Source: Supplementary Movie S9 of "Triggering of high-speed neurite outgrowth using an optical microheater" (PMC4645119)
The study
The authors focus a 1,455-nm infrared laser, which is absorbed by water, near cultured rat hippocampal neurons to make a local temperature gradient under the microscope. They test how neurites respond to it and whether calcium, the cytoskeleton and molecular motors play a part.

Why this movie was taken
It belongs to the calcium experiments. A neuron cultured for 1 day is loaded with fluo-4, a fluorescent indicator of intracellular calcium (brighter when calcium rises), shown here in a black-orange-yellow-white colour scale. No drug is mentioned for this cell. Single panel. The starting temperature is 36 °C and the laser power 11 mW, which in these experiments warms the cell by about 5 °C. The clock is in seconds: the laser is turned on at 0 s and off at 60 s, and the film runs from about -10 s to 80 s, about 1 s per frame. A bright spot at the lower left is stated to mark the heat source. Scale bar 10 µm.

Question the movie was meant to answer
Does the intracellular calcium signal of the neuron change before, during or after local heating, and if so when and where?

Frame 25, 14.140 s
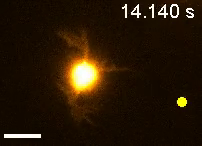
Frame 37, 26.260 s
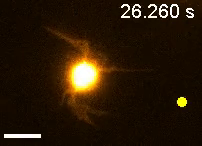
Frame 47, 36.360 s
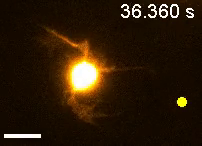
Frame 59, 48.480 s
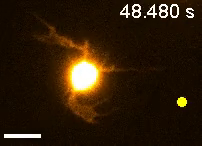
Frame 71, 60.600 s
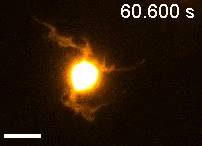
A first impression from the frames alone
The steep fluo-4 rise starts in the neurite farthest from the heat, about half a minute into heating, and reaches the heated side last. Seen: from about 29 s the away-facing neurite brightens along its whole length while keeping a width of about 1 µm. The soma steepens from about 33 s, and the heated-side process brightens weakly at about 35 s. Established: water heated by a laser reaches a near-steady temperature within seconds, so a direct thermal effect on dye or channels should start early and be strongest on the warm side. Inference: a threshold event such as channel opening, regenerative store release or local depolarisation occurred in one growth cone and then spread to the soma. Heat may have set the stage without choosing the site. A spontaneous growth-cone transient that happened to fall within heating is the main alternative.

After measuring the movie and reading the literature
One neurite brightens before the cell body
In one heated young neuron (one cell, one event), a neurite on the side away from the heat brightened along its visible length about 30 seconds into heating, some 3-4 seconds before the cell body's calcium signal jumped, but whether that first brightening is calcium or folding of the neurite was not tested.

This is one event in one cell, and the test that would decide it, a calcium-insensitive dye in the same neurite, cannot be run on this film.

A day-old hippocampal neuron loaded with fluo-4 is warmed for a minute from the right. Its soma brightens slowly, then steeply. The first reader claimed that the steep part starts in the neurite farthest from the heat and reaches the heated side last.

The lead is seen. At 30.3-32.3 s the away-facing neurite is 28% above its trend in its distal part, proximal part and shaft, while the soma rim is at 0% and the other processes within about 2%. The soma bends at 33.9 s, as in the authors' own unsaturated trace. The neurite peaks and declines before the soma peaks, so it does not merely reflect soma light.

Is it calcium? The neurite's fan had just folded, and a test over the whole film shows that its parts, taken singly, often change by 20% or more through movement (8 of 28 earlier windows in the proximal part). Only at frames 41-42 do all three parts exceed 20% together. Integrated signal rose after the folding, at constant or smaller width, with little matching loss nearby. Calcium is the better reading, at about 60%; folding or focus has about 30%. A membrane-dye movie is too saturated to decide, and a dim region in it rose 51% without any calcium signal. Video refresh blurs the onset to about 27-30 s.

Two parts of the claim fail or stay open. The heated-side process rises with the soma or about a second later, so 'last' is not established. Travel from growth cone to soma is not shown; the fits put the shaft slightly earlier than the tip.

Cause is untested. Temperature stabilises within 2 s, and the dye's thermal response appears as steps at laser-on and laser-off, so a direct thermal effect does not explain an event at 30 s. About three heated traces, this cell included, bend steeply, and no unheated one evidently does. That fits heat raising the chance of a threshold event, but those traces exclude moving neurites, and a spontaneous transient remains possible.

The paper plots the soma-type rise and left moving neurites out; I found no mention of order. The nearest known result is axon-to-soma calcium waves after neurotrophin-3. Neurite-by-neurite analysis of the authors' other heated cells would settle whether this repeats.

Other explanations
1. Folding or focus concentrates dye in the NW fan, and the calcium rise proper starts at 34 s (about 30%). For: fan folds at 23-29 s; shaft fell by about a third at 0-10 s as the fan moved; 20-34% single-region excursions without a calcium event; in CellMask movie S1, a calcium-insensitive dye, a dim region rose 51% in 4 frames. Against: the line signal was nearly flat during the folding itself; three regions rose together once only; little matching loss nearby.
2. A global rise seen first in thin processes because of surface-to-volume ratio (about 5%). Against: the thin E process and the S fan were within 2% at 30-32 s; E is noisy.
3. Spontaneous growth-cone transient by chance during heating (about 20% within the calcium reading). Slow waves in 18% of control growth cones per 10 min; not evident in unheated traces, which exclude moving neurites.
4. Direct thermal effect on the dye: rejected; steps occur at laser-on and laser-off, not at 30 s; temperature stabilises within 2 s (abstract).
5. Soma glow or display saturation: rejected for the lead.
6. Compression alone (about 5%): may shift NW onset by a few frames, mainly later.

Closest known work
Nearest: PMC5484694 (passages read). In cultured hippocampal neurons, neurotrophin-3 applied to the axon sets off calcium waves from axon to cell body, needing ryanodine receptors. Same: neurite before soma in hippocampal neurons. Differs: chemical local stimulus, polarised neurons, no heat. Left as new, if this is calcium: the lead of an unpolarised neurite on the cooler side during mild heating, 1 case.
PMC9393153 (passages read): infrared-heated sensory neuron somata; calcium highest in heated parts and spreading to unheated parts in about 3 s. Differs: starts on the heated side, brief strong pulses.
PMC4061854 (passages read): spontaneous slow growth-cone calcium waves in rat hippocampal neurons, 18% per 10 min. Differs: no heat; larger (at least 150% above baseline); spread to the soma not studied.
PMC9371657 (passages read): heat-induced store release in HEK cells and muscle. Differs: cell type; bursts within about 0.5 s or after recooling.
PMC8921355 (review, passages read): cites the source paper for calcium influx in outgrowth; no neurite-first onset in the passages read.
PMC11082174 (word search for calcium gave no match). 
PMC6139448 (infrared calcium release in spiral ganglion neurons) could not be opened.

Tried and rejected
- Single-region z values as evidence: overstated once windows elsewhere were tested; replaced by the joint criterion, chosen after seeing the event.
- Soma core as timing reference: saturated; rim and Fig. 3b used.
- NW sigmoid half-rise: poorly bounded, not used for the lead.
- Growth-cone-to-soma travel: not shown; fits lean to shaft first.
- E distal process: too dim.
- 'Heated side last': not separable from soma.
- CellMask movie S1 as shape control: saturated and confocal; two large regions rose at most 8% and 12% in 4 frames, but a dim region rose 51% with single steps to 59%.
- First soma-sector script failed on a print error and was rerun.

